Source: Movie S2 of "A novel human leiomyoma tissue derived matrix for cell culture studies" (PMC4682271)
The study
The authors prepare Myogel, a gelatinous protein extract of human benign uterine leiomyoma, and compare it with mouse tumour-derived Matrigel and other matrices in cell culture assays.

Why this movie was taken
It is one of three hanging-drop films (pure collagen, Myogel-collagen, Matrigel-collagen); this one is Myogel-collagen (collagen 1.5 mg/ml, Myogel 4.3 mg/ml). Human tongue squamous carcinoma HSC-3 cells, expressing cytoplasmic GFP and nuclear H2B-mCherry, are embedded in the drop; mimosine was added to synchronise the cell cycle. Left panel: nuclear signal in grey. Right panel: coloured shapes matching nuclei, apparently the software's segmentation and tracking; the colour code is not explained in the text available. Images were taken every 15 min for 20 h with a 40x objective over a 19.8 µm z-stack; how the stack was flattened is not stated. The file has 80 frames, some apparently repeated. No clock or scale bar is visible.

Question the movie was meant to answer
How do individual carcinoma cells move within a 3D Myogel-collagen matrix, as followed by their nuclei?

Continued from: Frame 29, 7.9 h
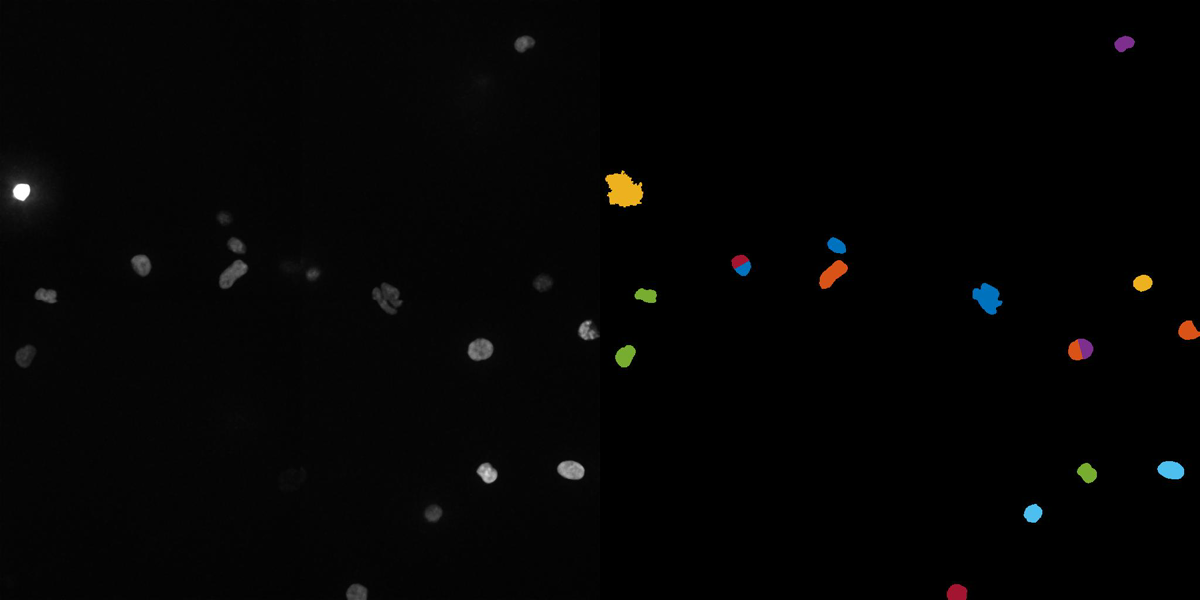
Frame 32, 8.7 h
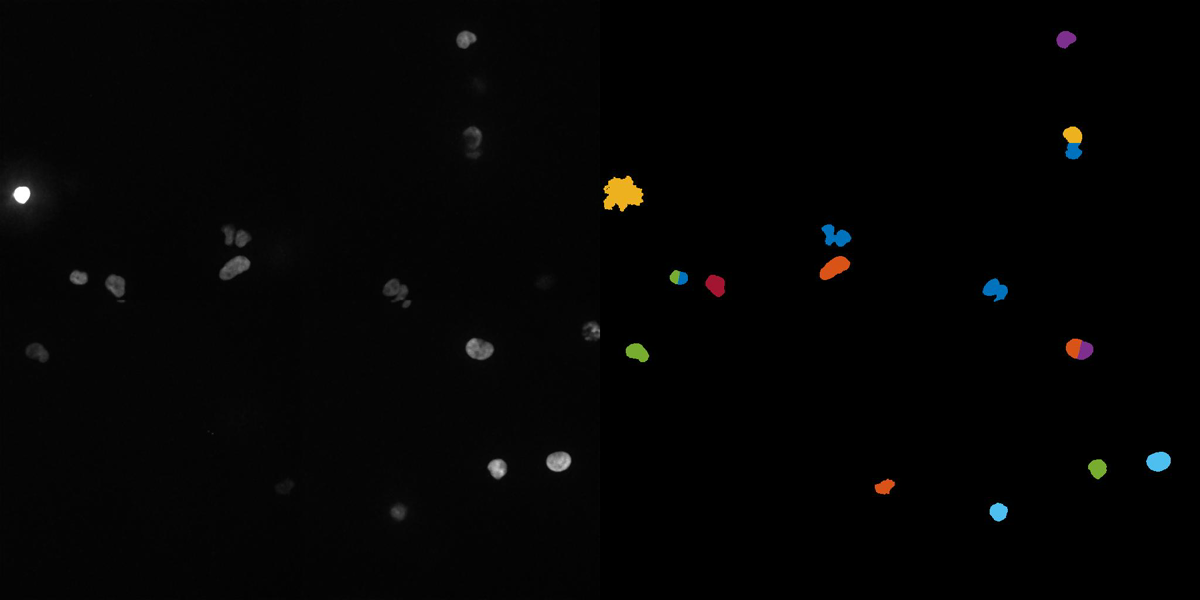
The HSC-3 cells show no completed division in this interval, but a very dim bottom-centre cell condenses: its chromatin breaks into strands and clumps at 8.5 h and is a smaller, brighter body by 8.7 h. The two condensed cells stay stalled. The left-edge cell keeps its smooth, intense ball about 2.5 h after turning stranded, making pyknosis (a dying, shrunken nucleus) or arrest more likely. The central cell also took about 2.5 h before segregating, so recovery is not excluded. The clumped right-hand nucleus is dimmer and still coarse after about 3 h, with no plate.

Movement remains selective. The uppermost cell travels about three nuclear diameters left by 8.5 h, then pauses; a lower-right cell moves steadily left by nearly two. The two nuclei below the left-edge cell approach each other from opposite sides, while the large right-hand nucleus hardly shifts, so drift cannot explain this.

The faint daughter pair keeps turning in contact without condensing. A dim upper-right nucleus appears, probably rising into depth, then shows two unequal parts without a visible mitosis. The central daughters have nearly faded.

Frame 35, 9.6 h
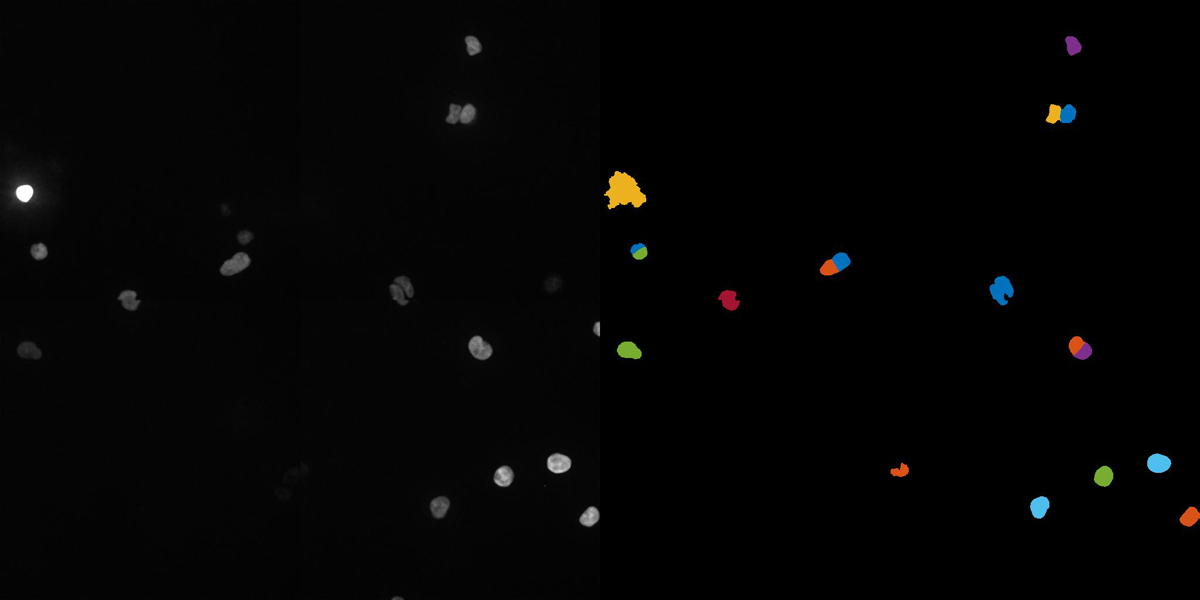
One HSC-3 cell divides: the very dim bottom-centre nucleus, compact at 8.7–9.0 h, is two separate bodies by 9.3 h, which grow paler by 9.6 h. The left-edge cell's chromatin remains a smooth, intense ball about 3.4 h after turning stranded, now longer than the central cell needed before segregating. Pyknosis or lasting arrest therefore looks likelier than a slow mitosis, though nuclear signal alone cannot confirm death. The clumped right-hand cell slips almost entirely out of the field, its outcome unresolved.

The dim upper-right nucleus fades, then returns brighter as three touching bodies at 9.3 h and two at 9.6 h. None condenses, so several adjacent cells moving in depth fit better than division.

The two cells that approached each other below the left-edge ball part again. The smaller nucleus speeds up and travels nearly three diameters toward the ball, while its partner shifts little the other way. A lower-right cell covers about two diameters mostly by 9.3 h, then slows, suggesting intermittent traction. The large right-hand nucleus only develops a notch. The faint daughter pair overlaps into one rounder outline, then shows two ovals side by side again.

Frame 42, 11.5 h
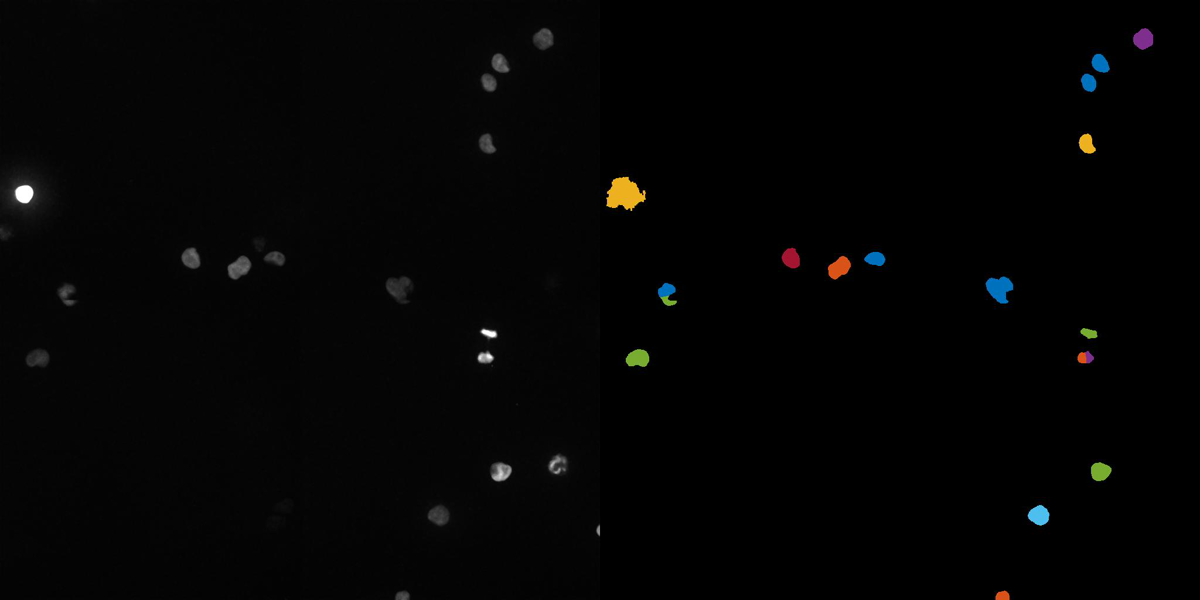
The large, nearly stationary right-hand HSC-3 cell divides. Its notched nucleus is intact at 10.1 h and broken into bright clumps by 10.4 h. It forms a compact bar that turns about 90° by 11.3 h, probably as the spindle rotates, and by 11.5 h two intense bars lie apart (anaphase), about 1.1 h after clumping. Its lobes enter one chromosome mass, favouring a single lobed nucleus.

A bright lower-right neighbour clumps its chromatin at 11.0 h, packs into a narrow mass, then appears as a broken ring, probably a chromosome rosette turning end-on. It has not segregated. The left-edge ball is unchanged after over 5 h, further favouring death or arrest.

The upper-right cluster opens into three nuclei, which with the topmost cell form a chain of four, then spread without condensation, so these are separate cells that had overlapped or lain out of depth.

Below the ball, the smaller traveller reverses away from it, while its former partner moves to the central cells, fastest between 10.7 and 11.0 h, suggesting intermittent traction.

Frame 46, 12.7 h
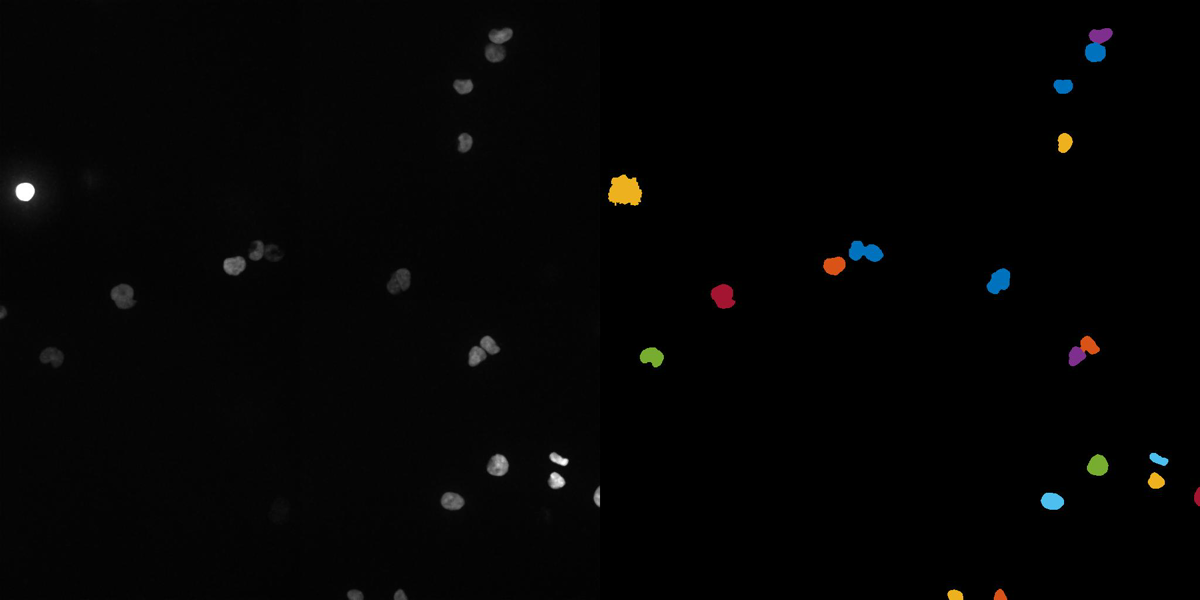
Both right-hand HSC-3 divisions now reach chromosome segregation. The upper cell's anaphase bars swell and dim by 11.8 h as the H2B-mCherry spreads through decondensing chromatin; its daughters then turn around each other but stay adjacent. The lower cell's broken ring packs into a bright, irregular mass and splits into two parallel bars by 12.4 h, confirming that the ring was chromosomes in mitosis. Clumping to segregation took about 1.4 h, slower than the first dividers. The left-edge ball remains unchanged after more than 6 h, again favouring death or arrest.

Elsewhere, the leftmost central cell moves about four nuclear diameters away from its neighbours, mostly by 12.1 h, then slows, while the small traveller below the ball reaches the left edge. Two upper-right nuclei approach and part, so contact does not hold them together.

The faint daughter pair shows spread arms at 12.1 h and one compact outline at 12.4 h without condensing, as the two nuclei turn and overlap. More than 11 h after their division they are still together.

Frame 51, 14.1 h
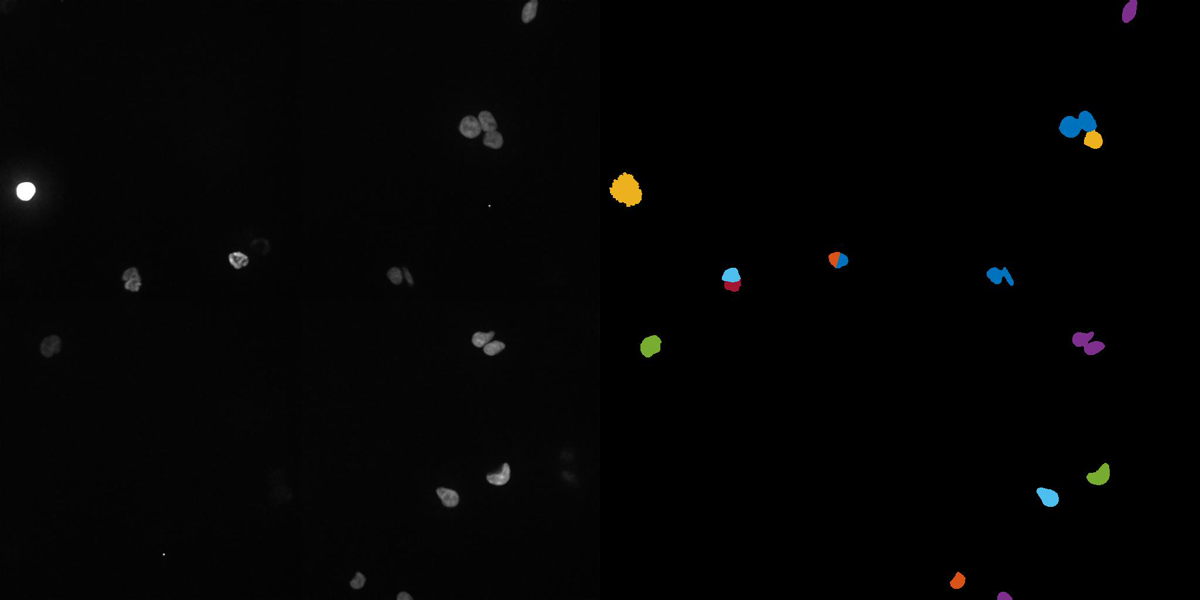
The left-central HSC-3 cell divides. Its chromatin coarsens by 13.2 h, packs into a bright, dumbbell-shaped bar at 13.5 h (a metaphase plate seen edge-on), reappears as a spiky disc at 13.8 h as the plate turns face-on, and by 14.1 h lies as two grainy, touching masses, probably just after segregation. The last right-hand pair exits mitosis: its bright masses dim and swing from stacked to side by side by 13.0 h, then fade further than decondensation alone would explain, so they are probably also leaving the imaged depth. The earlier right-hand daughters keep turning around each other while touching.

The bright central nucleus becomes coarsely stranded, with a pronounced rim, by 13.8–14.1 h. This could be prophase, but chromatin gathered at the nuclear rim is also typical of early apoptosis.

At the upper right, three cells converge into a touching cluster while the fourth moves away to the top edge, which argues against shared drift. One lower-right nucleus becomes a crescent around a smooth, round hollow, so a vacuole or engulfed body may press on it; its neighbour becomes a teardrop, probably through cytoskeletal or matrix forces. The left-edge ball is unchanged after nearly 8 h.

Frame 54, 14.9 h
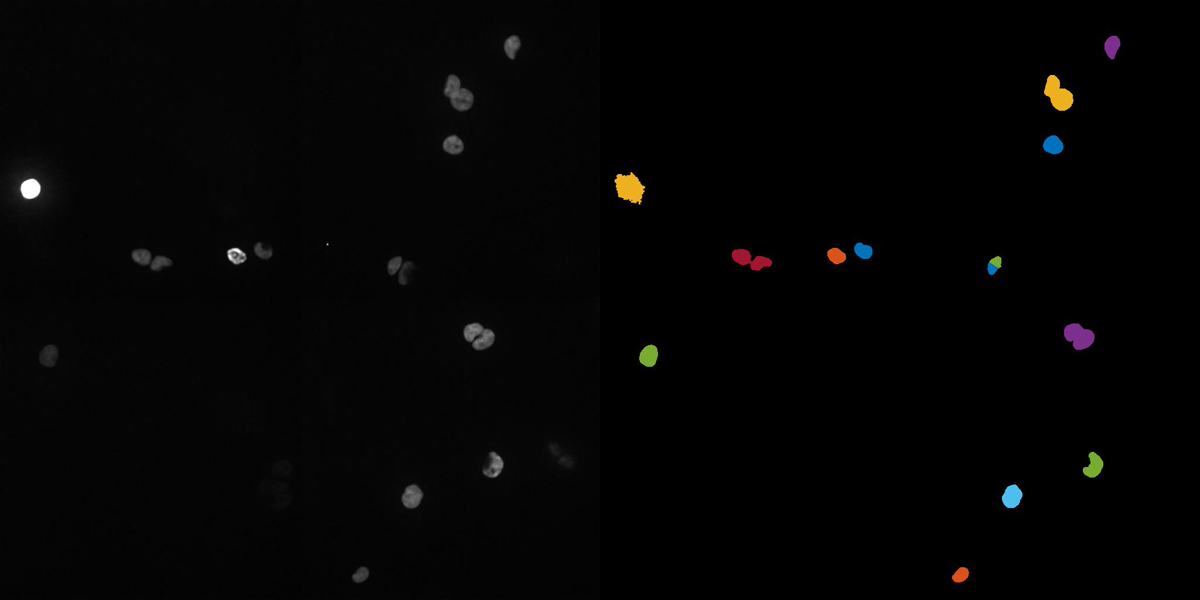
The left-central HSC-3 cell completes its division. Its two chromatin masses stand apart by 14.4 h, with nearly equal total H2B-mCherry, move further apart by 14.6 h as small, dim daughter nuclei, then swing side by side and touch by 14.9 h. The bright, coarsely stranded nucleus to their right still forms no plate, leaving prophase, delay or death open. The dim nucleus emerging beside it is a neighbour, not a daughter.

The lower-right teardrop nucleus rounds up while travelling about two diameters left, so its deformation was reversible; its crescent-shaped neighbour stays deeply indented and moves little. At the upper right, the touching trio rearranges and sheds one cell, while the fourth turns back from the top edge. The earlier right-hand daughters keep turning in contact.

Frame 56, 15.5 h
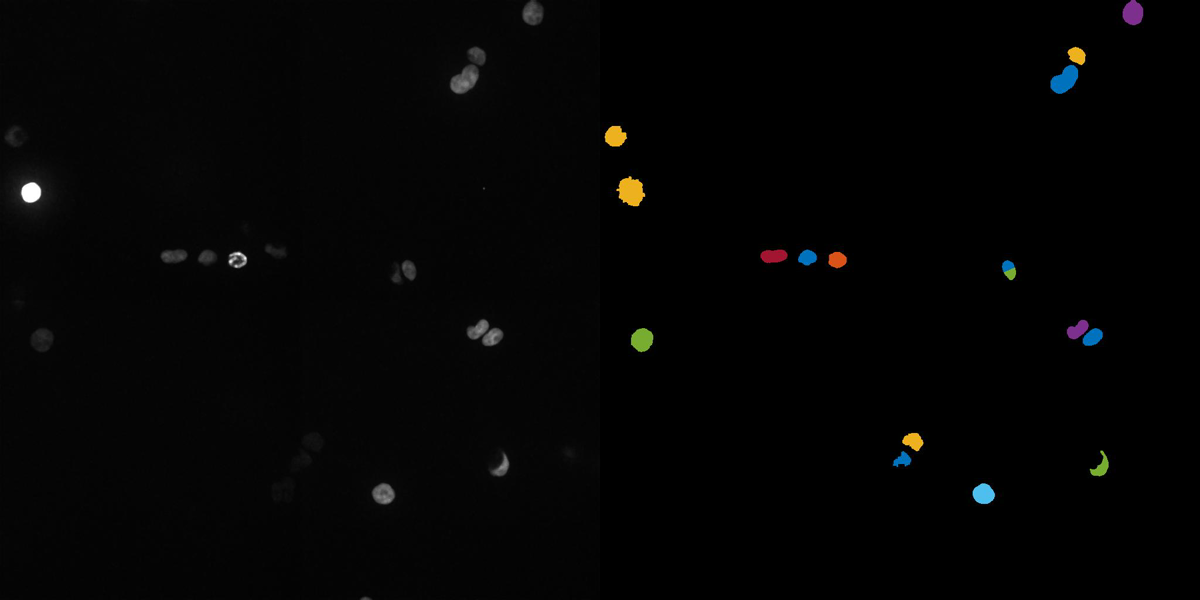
The upper-right HSC-3 cells move together, all upward but at different speeds. The cell shed from the trio climbs about two to three nuclear diameters and rejoins it as another slips ahead, and the topmost cell turns back to the edge. Local matrix deformation could contribute, but the rearrangement favours cell-driven movement.

The bright central nucleus keeps its coarse strands without a plate about 1.4 h after they appeared, so delayed mitosis or death remain open. The left-central daughters shift toward it, overlap by 15.2 h, then appear as an elongated, slightly bilobed body and a separate nucleus; a third cell could be included. The right-hand daughters part slightly after turning in contact.

The lower-right crescent thins further while its neighbour moves steadily left and rounds. A large vacuole, an engulfed cell or chromatin collapsing during death could cause this thinning, as well as outside force. The faint daughter pair overlaps into a compact outline, then shows an oval beside a dimmer one, the two sisters probably lying at different depths.

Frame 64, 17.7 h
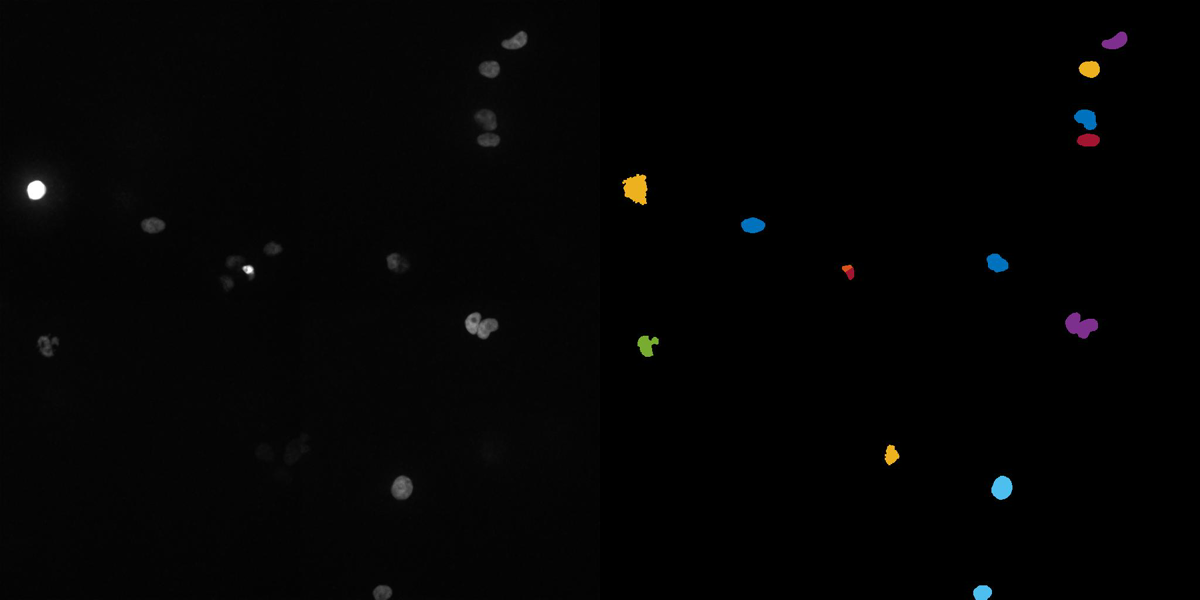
The bright central HSC-3 cell packs its coarsely stranded chromatin into an irregular bar by 16.6 h, then into a much smaller, intense body by 17.7 h, about 3.6 h after the strands appeared. Its rim-gathered strands broke into beads before this collapse, so pyknosis in a dying cell now seems likelier, but a metaphase plate seen end-on remains possible. The dim bodies around it look mainly like neighbours, although fragments cannot be excluded. The lower-left nucleus, smooth at 17.5 h, abruptly breaks into clumps and notches by 17.7 h; prometaphase and early death both fit.

A dim cell makes the fastest run here: from 15.8 to 16.9 h it covers about seven nuclear diameters down to the left-edge ball, then backs away. The ball itself hardly shifts, so this is migration, not drift.

The left-central daughters appear to pass each other between 16.6 and 17.5 h, one moving toward the condensing cell and the other away. The upper-right four crowd together, then string out downward by 17.5 h, reversing their earlier climb, as if repeatedly regripping the matrix or each other.

The faint daughter pair shows two distinct ovals at 16.9 h. The crescent fades after 16.6 h, through loss of depth or death. The left-edge ball persists beyond 11 h, making recovery unlikely.

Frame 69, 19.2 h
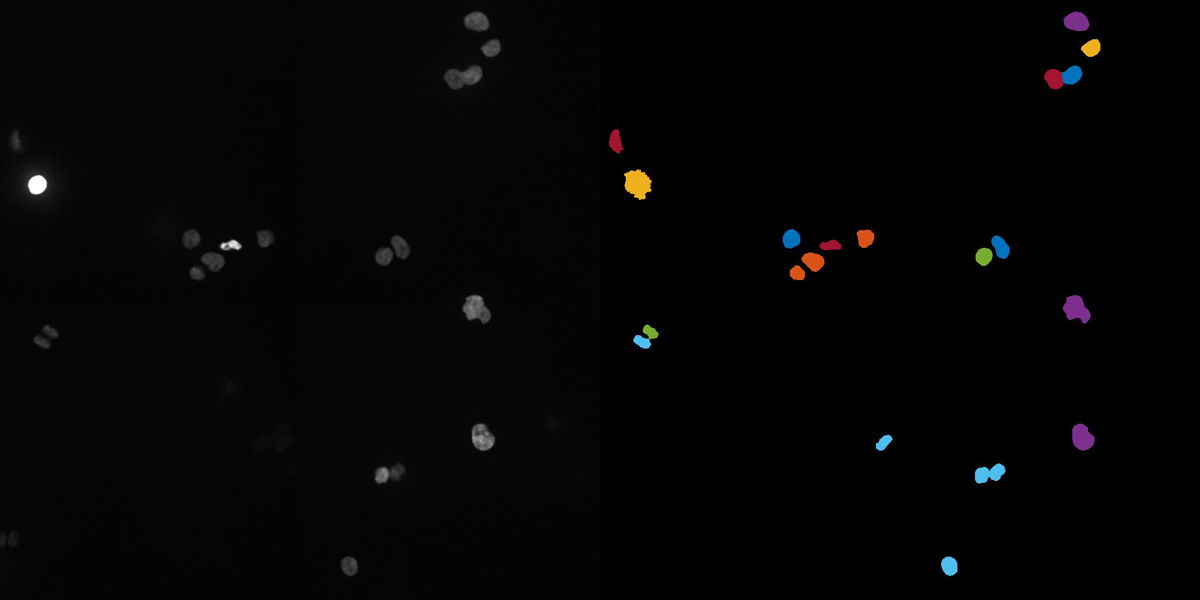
Two more HSC-3 cells divide. The lower-left cell's clumped chromatin narrows into a bar by 18.6 h and splits into two parallel bars by 19.2 h, a metaphase plate entering anaphase, so its clumping was prometaphase rather than early death. The lower-right oval nucleus clumps at 18.3 h, rounds up, and becomes two small touching bodies by 19.2 h; their unequal brightness probably reflects a tilted spindle.

The crescent nucleus returns at 18.3 h and fills out into a bright oval by 19.2 h, so its fading was loss of depth and its indentation reversible. The intense central body stays small, then stretches into uneven lumps without a recognisable anaphase, favouring pyknosis and fragmentation. Nuclei gather around it, some probably by rising into depth.

The faint daughter pair stands apart as two ovals but remains adjacent, about 18 h after its division. The upper-right lower pair first drifts down, then climbs from 18.6 h, while the topmost cell leaves and returns. A dim cell rounds the unchanged left-edge ball.

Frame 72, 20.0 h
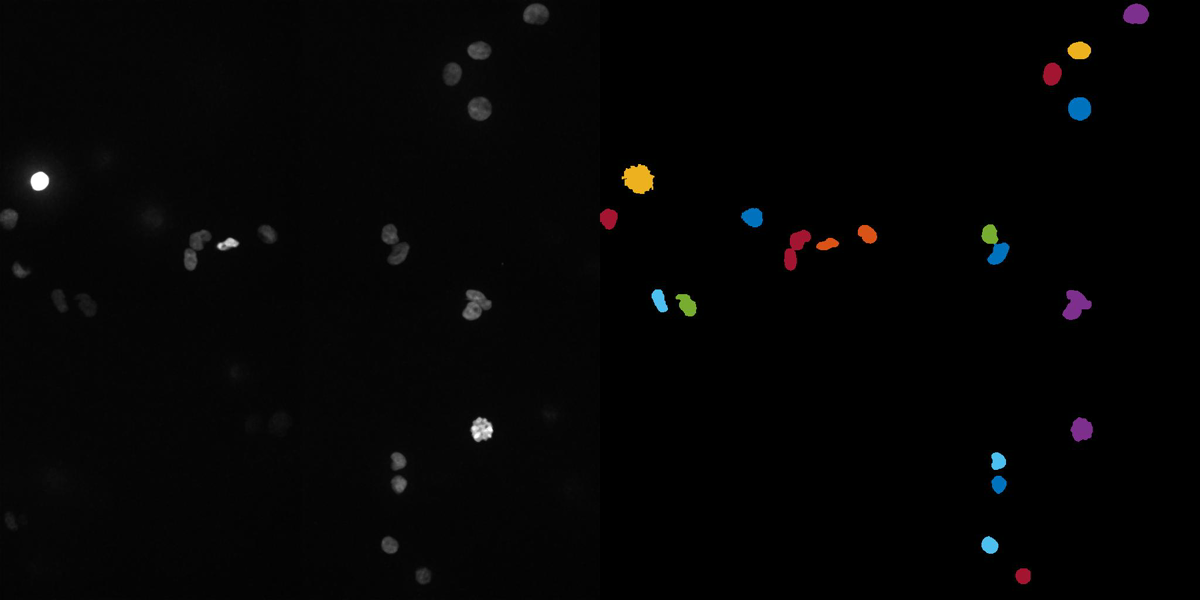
The HSC-3 cell whose crescent nucleus filled out now appears to be entering mitosis. Its chromatin is speckled at 19.4 h, a bright broken ring at 19.7 h and a round cluster of intense clumps by 20.0 h, fitting prometaphase, though no plate has formed. Its earlier filling-out may therefore have been pre-mitotic rounding.

The lower-left division finishes: its anaphase bars swell, dim, swing side by side and part as they shift inward. The lower-right pair turns in line, stays close and becomes equal in brightness, supporting daughters of a tilted spindle.

The upper-right cells disperse. The topmost moves about three diameters right along the edge, the next dims briefly at 19.4 h and shifts only slightly left, and the lower pair overlaps before separating. The bottom cell moves about two diameters right. The condensed left-edge ball shifts by less than half a diameter meanwhile, so such divergent paths again favour cell-driven motility over gel drift.

The intense central body still shows no anaphase as neighbours shift around it, and the left-edge ball ends unchanged after more than 13 h, so lasting arrest or death fits best.

